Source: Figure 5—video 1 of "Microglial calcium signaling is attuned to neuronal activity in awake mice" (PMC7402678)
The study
The authors use two-photon imaging through a cranial window over the somatosensory cortex of awake, head-restrained mice to record calcium in microglial somata and processes, and ask how it relates to changes in neuronal activity.

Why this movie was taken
It belongs to a longitudinal experiment in which mice with chronic windows (GCaMP6s;Cx3Cr1 CreER-eYFP) were imaged at baseline, given the convulsant kainate (i.p.) until they had at least eight generalized seizures (status epilepticus), and re-imaged over 14 days. This recording is from day 1 (label "D1 Post-KA"). Microglia express the cytosolic calcium sensor GCaMP6s (brighter when calcium rises); a weak constant eYFP signal is collected in the same channel. Single panel in pseudo-colour, apparently dark blue/purple for low and yellow/white for high signal (scale not stated). Imaging depth was 55–80 µm, acquired at 1 Hz; the printed clock runs from 0 to 14 min 52 s over 136 frames, about 6.6 s per movie frame. Scale bar 20 µm.

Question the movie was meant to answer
One day after status epilepticus, what does calcium activity in microglial somata and processes look like across the field, in space and time?

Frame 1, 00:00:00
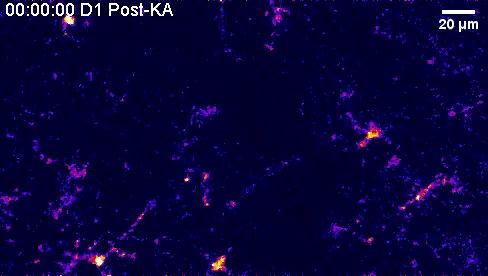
Microglia, the resident immune cells of the cortex, are being filmed in layer 1 or just below it in an awake mouse. Each cell has a small soma and fine branched processes that survey nearby synapses, neurons and vessels. In healthy cortex their calcium is mostly quiet, with occasional transients that are more frequent in processes than in somata. Calcium can rise when purines such as ATP or UDP, released by active or injured cells, engage microglial receptors and trigger store release or calcium entry. One day after kainate-induced status epilepticus, the recording asks whether such signalling has become more frequent, larger or more widespread.

At this moment the signal is patchy. A few compact bodies about 10 µm across, probably somata, are strong, and one extends short, bright stubs. Some isolated process segments are also bright, including a straight stretch roughly 30 µm long, while the processes of other cells, as in the close-up, are dim and broken. High GCaMP6s signal is therefore confined to a few cells and compartments rather than shared across the network. A single frame cannot establish activity: constant eYFP, or more cell volume in the focal plane, could also make somata bright. Rises and falls over time will identify calcium events.

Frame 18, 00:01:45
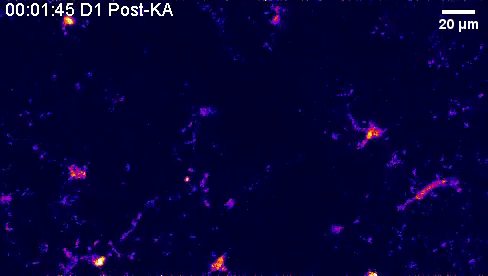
Microglial processes are producing brief, isolated calcium flashes while most somata hold steady, with no wave or field-wide rise. A spot about 20 µm below the second top-edge soma lights up at 1:19, stays bright to 1:32 and is gone by 1:39, and a process of the left-edge cell is brightest at 1:12-1:19. Neither spreads to a neighbouring cell. Since eYFP is constant, rises of this kind probably report GCaMP6s. Local purine release after the seizures could drive them, but the movie does not show the trigger.

Larger changes are weaker evidence for calcium. At 0:12, 1:25 and 1:45 the stellate cell on the right, the elongated body below it and a thick patch of the left-hand cell strengthen while the lower-left cell's fine branches fade; at 0:19 and 1:32 the branches are back. Cells more than 200 µm apart changing together, some up and some down, more likely reflect small focal-depth shifts in an awake mouse. The "straight process segment" is better read as an elongated cell body or thick main branch whose ends come into view at different depths. Steadily bright somata may reflect sustained calcium or eYFP.

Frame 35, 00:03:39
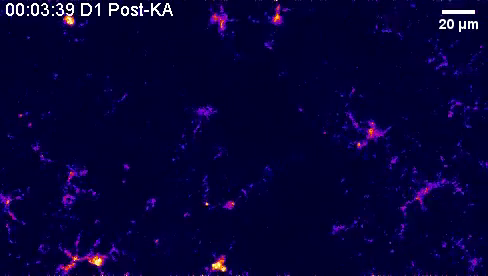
Single microglia and short process segments are producing brief, local calcium rises, with no spread to neighbours. The strongest is in the left-hand cell: its roughly 20 µm side branch flares at 2:12, is dim one step later and lights up again, more weakly, at 3:19, while the soma beside it barely changes. The spot below the second top-edge soma also flashes again at 2:12-2:19. A cell at the right edge flares at 2:05 and is dim again by 2:25, the bulbous end of the long process beside the lower-left cell flashes at 2:59 and falls by 3:05, and a cell near the top is newly bright at 3:39. Such flashes fit GCaMP6s transients. Repeated firing of one segment suggests that a process can signal without its soma, perhaps at a site that keeps receiving purines.

Slower changes are not clearly calcium. At 2:39-2:52 the elongated, right-hand stellate and left-hand bodies look thick while the lower-left branches dim; from 2:59 fine branches return. Distant cells changing together again point to small focal-depth shifts.

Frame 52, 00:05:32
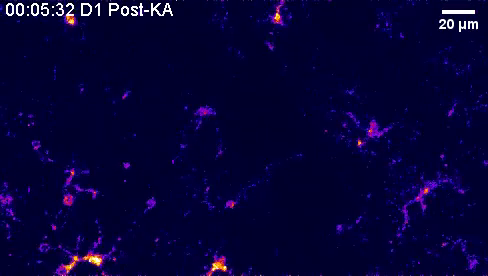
A single microglial process keeps firing its own calcium transients while its apparent soma stays quiet. In the left-hand cell, the roughly 20 µm side branch is dim at 3:39, flares along its length at 3:59, is still raised at 4:05 and has fallen by 4:12; it lights up again, more weakly, at 4:32. The soma and the cell's upper branch barely change during the flares, so GCaMP6s reports process-level events, perhaps purine-driven calcium entry or store release. In healthy awake mice, too, microglial calcium events occur mainly in processes and tend to stay local [PMC12772526]. The soma strengthens only from 4:59, too late and too modestly to show propagation from the branch.

Other cells act separately: the cell near the top that lit up at 3:39 is gone by 3:59, and the left-edge soma flashes at 5:12, then falls back.

Focus still intrudes. At 4:52 the lower-left cell loses its fine branches while a long thin process appears beside it and the left-hand soma dims. The side branch's fall by 4:12 came with the lower-left branches still in view, so it is probably a true calcium fall.

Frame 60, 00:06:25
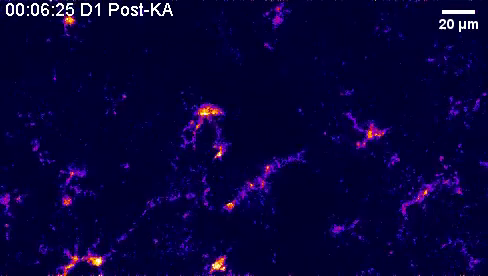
Two neighbouring microglial structures near the centre are raising calcium almost together, mostly in processes first. A spot on one long process flashes at 5:39, subsides and flares again at 6:05, while a separate patch about 35 µm along it strengthens from 5:52. By 6:19 the stretch between them has filled in, so the process looks recruited from several hotspots rather than swept by one wave. In the arched cell above, a process tip flares at 6:19, before the soma's large rise at 6:25.

The near-coincidence could mean a shared local purine source acting on both, but the release is not visible. At right, the elongated body fires its own brief transient, peaking at 6:05 and falling by 6:19.

The 6:19 rises are credible because the lower-left cell's fine branches stay in view. At 6:25 they thin, its long process reappears and the top cell dims, so a focal shift may exaggerate the somatic increase and tip-to-soma spread remains unproven.

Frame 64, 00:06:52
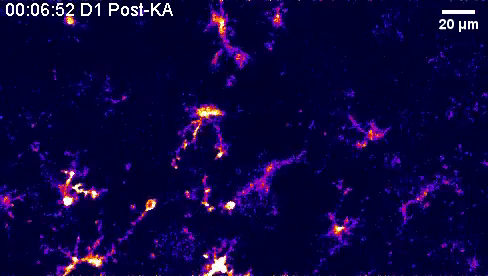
Microglial calcium elevations are now recruiting outward from the centre of the field. After the central hotspot's lasting rise at about 6:05 and the arched cell's at 6:19-6:25, the bottom-centre cell, about 40 µm from the hotspot, surges at 6:39 and stays high. The stellate cell at lower right climbs over 6:39-6:52, and by 6:52 the left-hand and top cells, each about 100 µm away, light up across soma and branches. That is roughly 2 µm/s, slow enough for a diffusing signal such as a purine or a cell-to-cell relay, though no messenger is visible. Spread is selective: the right-hand stellate and elongated cells, 95-120 µm away, barely change. In other work, epileptiform drive with bicuculline evoked wave-like microglial calcium activity [PMC4424843].

The left-hand cell earlier signalled in one branch alone; here soma and branches rise almost together, too fast to tell where the event began. The arched cell's soma dips at 6:39 but is high by 6:45-6:52, making its 6:25 rise more credible.

The long thin process ends in a ring-like bulb about 6 µm wide that flashes at 6:32 and 6:52; it may be a phagocytic pouch, though engulfment is not visible. Focus is unlikely to explain the last flares, since the lower-left cell keeps its fine branches at 6:45 and 6:52.

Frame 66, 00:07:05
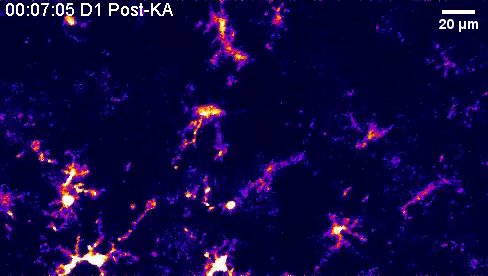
The left-hand microglia's calcium elevation is now spreading outward through its arbor. Its soma stays near maximal and its side branch remains strong, with only a slight dip at 7:05, while the upper fork, fine processes below the soma and a beaded patch about 40 µm away strengthen between 6:52 and 7:05, though the patch's link to this cell is not visible. Main branches therefore light up before finer or more distant parts, which could mean calcium spreads within the arbor or that outlying processes are reached later by an outside signal.

The lower-left cell, about 90 µm from the central hotspot, joins with a cell-wide rise: its soma and main branches jump at 6:59 and remain high. The long process now looks continuous with it, and its ring-like bulb fades by 7:05 as the soma stays high. Tip-to-soma signalling is possible, but no travelling front is visible within the cell.

The lower-right stellate cell recruits more processes, whereas the arched cell's process tips fall. A faint upper-right cell flickers at 6:59. Fine branches persist, so focus alone is an unlikely explanation.

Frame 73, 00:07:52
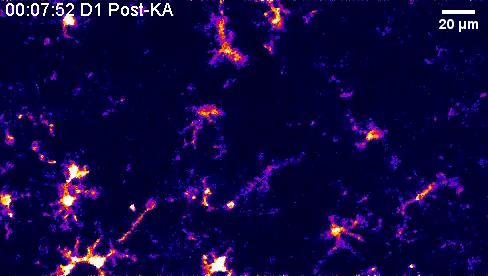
The outward recruitment reaches the most distant responding microglia, while the left-hand, lower-left and bottom-centre cells hold calcium high for most of a minute or longer, unlike the earlier brief flashes. The left-edge soma climbs from 7:05 to 7:39, the top-left soma to a plateau by 7:25 and the second top-edge cell from 7:19 to 7:32. Lying about 120-150 µm from the central hotspot, they rise last, which supports a slowly spreading signal, although about ten cells are too few to show its route. Prolonged store release with calcium entry, possibly from continuing purine exposure, would fit, but no source is visible. Somata already near the top of the display hide further changes.

At 7:52 the left-hand cell's side branch and the processes below its soma dim while its upper fork thickens. The arched cell weakens and the distant elongated body strengthens in the same step, so this is probably a focal shift rather than recovery.

The beaded patch now resolves into a second ring-like bulb, bright from 7:12 to 7:45. Ring-shaped endings could be phagocytic pouches, but no cargo or uptake is visible.

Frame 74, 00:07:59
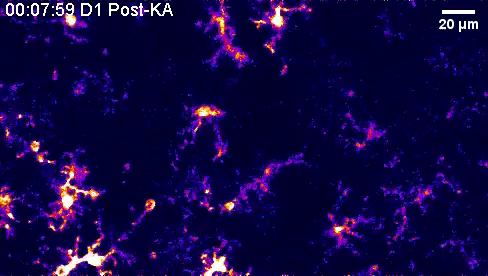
The left-hand, lower-left and bottom-centre microglia are still holding calcium high, but most of the other changes in this 6.6 s step look like a shift in focal depth rather than signalling. The left-hand cell's upper fork shrinks to a thin stalk as its side branch and bulbous tip return. In the same step, far across the field, the elongated body gives way to fine branches and the right-hand soma dims. This mirror image of the 7:52 swap between fork and side branch fits focus better than branch-level calcium.

The three somata stay near the top of the display in both planes, which supports a sustained cytosolic elevation. The second top-edge cell has a strong soma and visible side processes, so its flare may be continuing, though focus could contribute.

Both ring-like bulbs reappear in place with dim centres. Cytosolic GCaMP6s would be excluded from an internal compartment, so they are probably lasting pouches, possibly phagocytic; no cargo is visible.

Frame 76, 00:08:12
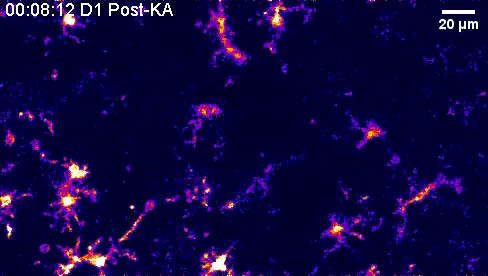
The left-hand, lower-left and bottom-centre microglia are probably still in their long calcium elevations, although the lower-left cell looks weaker as the focal plane moves. At 8:05 its soma and main branches are almost uniformly saturated; by 8:12 the branches have dropped to a patchy, moderate signal and only part of the soma is maximal. Calcium pumping and store refilling could lower GCaMP6s in this way, but in the same step the elongated body and right-hand soma return, the arched cell dims, and the left-hand cell's upper fork swells to saturation as its side branch fades, much as at 7:52. Such a field-wide swap points to focus, so recovery cannot be read here. The fork must still be high in calcium or rich in eYFP.

The long process's bulb dims at 8:05 with its ring outline intact, while the other bulb stays bright. That suggests a local calcium fall before the larger focal change, rather than loss of the pouch.

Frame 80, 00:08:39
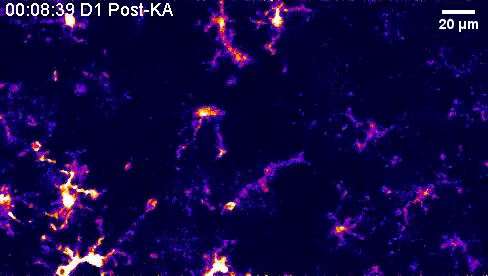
The left-hand, lower-left and bottom-centre microglia are still holding calcium high, now for well over 1.5 minutes. The lower-left cell's soma and branches dim further by 8:19, then return to near saturation by 8:32-8:39. Over the same steps the left-hand cell's swollen fork thins to a stalk, its side branch returns, and far away the elongated body breaks into fine branches. Such matched changes indicate a slow return of focus to the 7:59 plane, not a dip and recovery in calcium. Persistent purine exposure with continued calcium entry could sustain the elevation, but no source is visible.

The shifting plane also reveals arbor structure. The left-hand ring-like bulb connects through beads almost to the fork, so it probably belongs to that cell. At 8:19 the long process seems to continue beyond its bulb toward the centre, so that bulb may not be a terminal ending. Other small rings appear briefly near the left edge, making pouch-like swellings look common here, though no cargo is visible.

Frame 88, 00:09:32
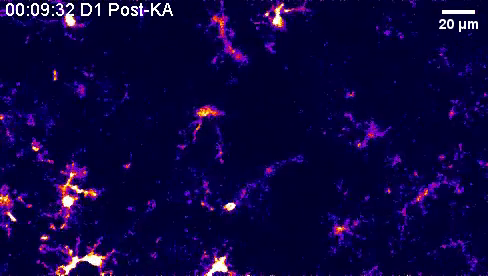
The left-hand, lower-left and bottom-centre microglia are holding calcium high in their somata, now for more than 2.5 minutes, while other parts of the clustered elevation subside. The top cell and the lower-right stellate cell fade gradually to roughly half their peak rise, and by 9:32 the processes below the left-hand soma and the lower-left cell's secondary branches have become thin and broken. Thin processes, with more membrane per volume, might clear calcium faster than a soma. However, several distant arbors also weaken in the last step, so focus could contribute.

Near the centre, the compact hotspot at one end of the long diagonal process stays near saturation as the rest of the process dims. This fits local calcium retention or entry, and its persistence through smaller fluctuations makes focus alone less likely.

At 8:52 two small arbors at and above the right edge light up together for one step, independently of the cells on the left. One segment about 10 µm long stays bright at 8:59, fades through 9:05 and is dim by 9:12, with no visible spread.

The lower-left long process's bulb fades unevenly. The elongated body's repeated brightening and dimming is not clearly calcium.

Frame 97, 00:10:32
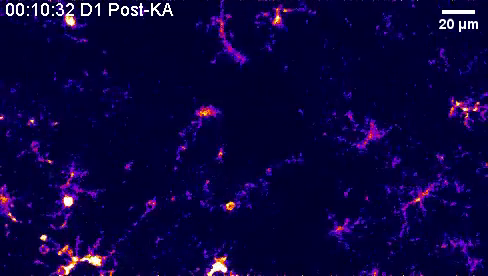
A microglial arbor at the right edge is firing a series of brief calcium flares that recruit more of its processes each time, while some longer elevations begin to subside. One branch is bright at 9:39, several flare at 9:45, and after a lull more light up at 9:59 and 10:19; each falls back within a step. By 10:32 bright hotspots span about 20 µm. The nearest stellate cell, roughly 60 µm away, does not follow, so the signal stays within one territory. Local purine exposure is a possible driver, but no source is visible.

The bulb of the lower-left long process also flashes alone at 9:45, about five times its level one step earlier, and is largely dim again by 9:52.

The second top-edge cell weakens from about 9:45, probably recovering from its long flare. The left-hand cell's fork and side branch remain strong until 10:19, then drop sharply while its soma stays saturated. Branches may clear calcium first, but the lower-left long process is clearer by 10:32, so focus could contribute.

The central hotspot drops within one step at 9:39, then strengthens again from 10:12 as a ring with a dim centre. It is therefore another pouch-like bulb, without visible cargo.

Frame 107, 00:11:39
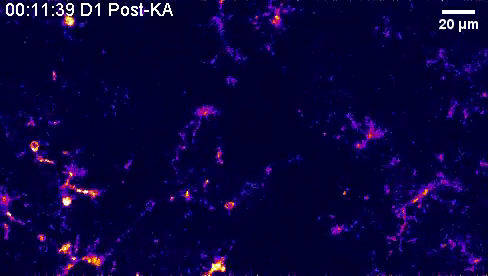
Long somatic calcium elevations are now waning, while processes and a bulb of the left-hand microglia start a fresh rise. The lower-left soma falls from saturation to a patchy, moderate signal by 11:39, and the bottom-centre soma shrinks to a smaller saturated core. Calcium extrusion and store refilling would do this. The distant elongated and right-hand cells show no lasting switch to the other plane, so focus is a less likely cause than at 8:12. As the lower-left soma fades, a swelling on one of its processes, about 18 µm away, stays bright and flashes at 10:59, so parts of the same cell are no longer in step.

In the left-hand cell, the side branch emerges at 11:05 and is strongly beaded by 11:39. The ring-like bulb about 40 µm from the soma returns at 11:19 and brightens with a nearby process segment, while the soma does not grow. Renewed process-level signalling is likely.

The right-edge arbor's elevation collapses within 13 s of 10:32. A weaker return at 11:25 is gone by 11:39. A process beside the second top-edge soma flashes at 11:05-11:12, again without spread to other cells.

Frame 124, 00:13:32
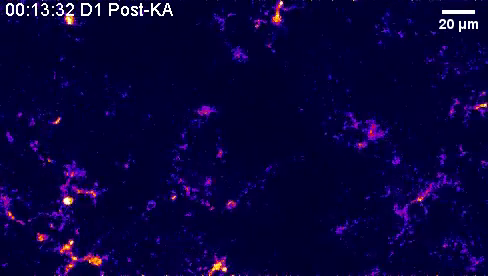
Several microglia fire brief calcium rises together, twice, without a lasting elevation. At 11:45 the second top-edge soma, the arched soma and the end of the top cell brighten in one 6.6 s step and then fall back. At 13:12 the arched soma, its bright process tip and beads along both arms rise together, with the left-hand cell's side branch and the bottom-centre soma; the arched cell has dropped by 13:19. The lower-left cell's fine branches stay in view and the right-hand cells do not swap, so focus is an unlikely cause. A shared purine or network-activity signal could link the cells, but none is visible. A spot about 55 µm from the arched soma flashes at 12:45-12:52 and is dim by 12:59, too early to be the start of the 13:12 rise.

The lower-left cell signals in its processes rather than its soma. A bulb about 33 µm from the soma flares at 12:12-12:25, then a swelling between the two at 12:32-12:39, while the soma hardly changes. This inward order hints at local spread that stops short of the soma.

The left-hand bulb's renewed rise was short, gone by 11:52. Near the right edge, one process segment is bright at 12:12-12:32 and again at 13:12; by 13:32 another, about 15 µm away, lights up, suggesting repeated local signalling.

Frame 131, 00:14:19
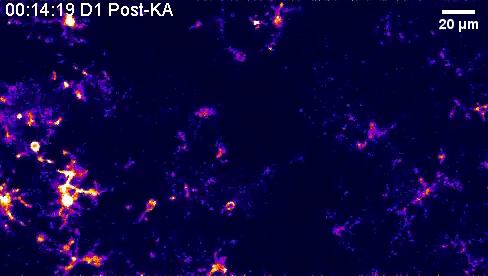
The left-hand microglia fires a new calcium transient that starts in its outlying processes and then takes over the whole cell. Its ring-like bulb, about 40 µm from the soma, is bright by 14:05, nearby beads and the side branch join at 14:12, and the soma and fork surge together at 14:19 as the branch strengthens further. The soma is still at its resting level at 14:12, making this the clearest process-first sequence so far, though no continuous front links bulb to soma. The left-edge cell, fine processes above it and the top-left soma rise in the same step as the left-hand soma, while the lower-left and bottom-centre cells do not. A shared local purine source could explain this regional grouping, but is not visible. Fork and side branch brighten together rather than swapping, so focus is an unlikely cause.

The long process's bulb intensifies at 14:12, after a spot about 14 µm away flashes at 14:05, suggesting possible spread along the process.

Earlier flares are brief: a left-edge process at 13:39, the bottom-centre cell at 13:45 and the elongated body at 13:52 each subside by the next or following view.

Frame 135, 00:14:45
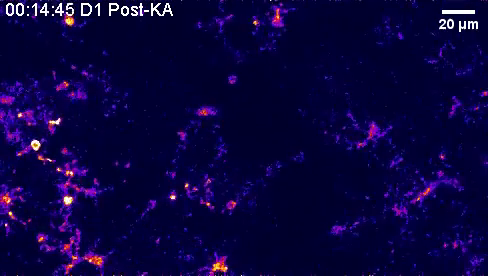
The left-hand microglia is recovering from its cell-wide calcium transient while its ring-like bulb lags behind. The fine processes around and below its soma dim from 14:25, and the soma, fork and side branch then fall roughly in step, to about half their rise by 14:39 and less than a third by 14:45, when only a smaller saturated core remains in the soma. Calcium extrusion and store refilling would do this. The bulb, the first part to brighten, stays near saturation, as do some nearby beads, which suggests it retains calcium or still receives it locally, although saturation may hide part of the early fall.

The left-edge cell peaks at 14:19-14:25 and fades sooner, so the regional rise does not end in step. The lower-left and bottom-centre cells change little, arguing against focus as the main cause.

The spread I suggested along the long process now looks weaker: the nearby spot brightens again at 14:25 and 14:45, when the bulb is fading or dim. Near the right edge, one process fades by 14:25 and another flashes at 14:32, again locally.

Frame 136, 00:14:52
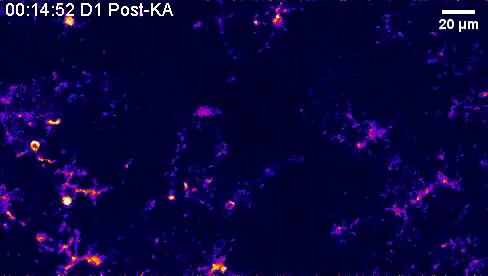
The left-hand microglia still holds high calcium in its ring-like bulb as the recording ends, while its soma is close to its level before the transient and much of the outlying arbor continues to fade. The bulb's rim stays near saturation but its centre is darker, and the beads between bulb and soma weaken, consistent with slow recovery. A dim lumen fits a pouch that excludes cytosolic GCaMP6s, although no cargo is visible.

The side branch brightens as the fork's beads dim, but this may not be a new branch signal: the distant elongated body thins and becomes more branched in the same step, resembling the earlier focus swaps. The left-edge soma's further dimming could be recovery, focus or both.

Across the recording, microglia one day after status epilepticus show brief process flashes, whole-cell transients and somatic elevations lasting minutes. Most events are local, but from about 6:05 to 7:32 elevations reached cells in order of distance from the centre, at roughly 2 µm/s, sparing the right-hand cells. Purine signalling could drive this, but the movie alone shows neither the trigger nor an increase over baseline.

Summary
Microglia survey cortex with fine processes, and cytosolic GCaMP6s reports calcium that may rise through store release or entry when purines or other signals reach them. At first (0:00-5:32), real events were brief local flashes; one side branch of the left-hand cell fired repeatedly (2:12, 3:19, 3:59, 4:32) while its soma barely changed. Other swings matched focal shifts. From about 6:05 a clustered elevation spread outward: the central hotspot and arched cell first, then bottom-centre and lower-right cells, left-hand, top and lower-left cells by 6:59, and left-edge, top-left and second top-edge somata by 7:32. Onset rose with distance, at roughly 2 µm/s, but right-hand cells about as far away did not join. Several somata stayed high for minutes; the dip at 8:12-8:19 was focus. As they waned, brief multi-cell rises followed at 11:45 and 13:12, and a lower-left process swelling, not its soma, flared at 12:32. At 14:05-14:19 the left-hand cell's bulb and nearby beads brightened before its soma, then recovered more slowly.

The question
Partly answered. One day after status epilepticus, microglial calcium activity is mostly patchy and local, with one large, ordered recruitment of about ten cells or cell parts. Processes flash for seconds to tens of seconds (2:12, 3:59, 9:45), cells fire brief transients (13:12, 14:19), and somata stay high for minutes (left-hand cell, about 5.5 min above half its rise). The outward order at 6:05-7:32 is clear, but few cells and 6.6 s steps cannot separate a spreading messenger from chance staggering around a shared trigger. Process-first onset is best supported at 14:05-14:19. Focal shifts, eYFP and display saturation limit amplitudes. The study's awake, kainate-free baseline in another field showed no comparable multi-cell rise in its roughly 10 min, but differs in animal and display, so an increase is not established here.

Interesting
1. Several processes carry ring-like bulbs 5-6 µm wide, at fixed positions and dimly present from the start, so the calcium events did not create them. They could be phagocytic pouches, but kainate seizures can impair microglial phagocytosis in hippocampus [PMC4881984]. The rings are clear, their function uncertain. Z-stacks with labelled neuronal debris and lysosomal markers would test for cargo.

2. The left-hand bulb brightens before its soma at 14:05-14:19 and stays high while soma and branches fade. Contact or engulfment might start local signalling that recruits the cell. Confidence is moderate for the order, low for causation. Faster volumetric imaging, with local purine uncaging at a bulb, could test it.

3. Elevations spread outward over about 150 µm in about 90 s. Wave-like microglial calcium has been seen after bicuculline, and a P2 blocker reduced transients in LPS-primed microglia [PMC4424843]. Confidence is moderate for the order, low for a purine cause. An extracellular ATP or UDP sensor, P2Y blockers and simultaneous neuronal imaging could test it.

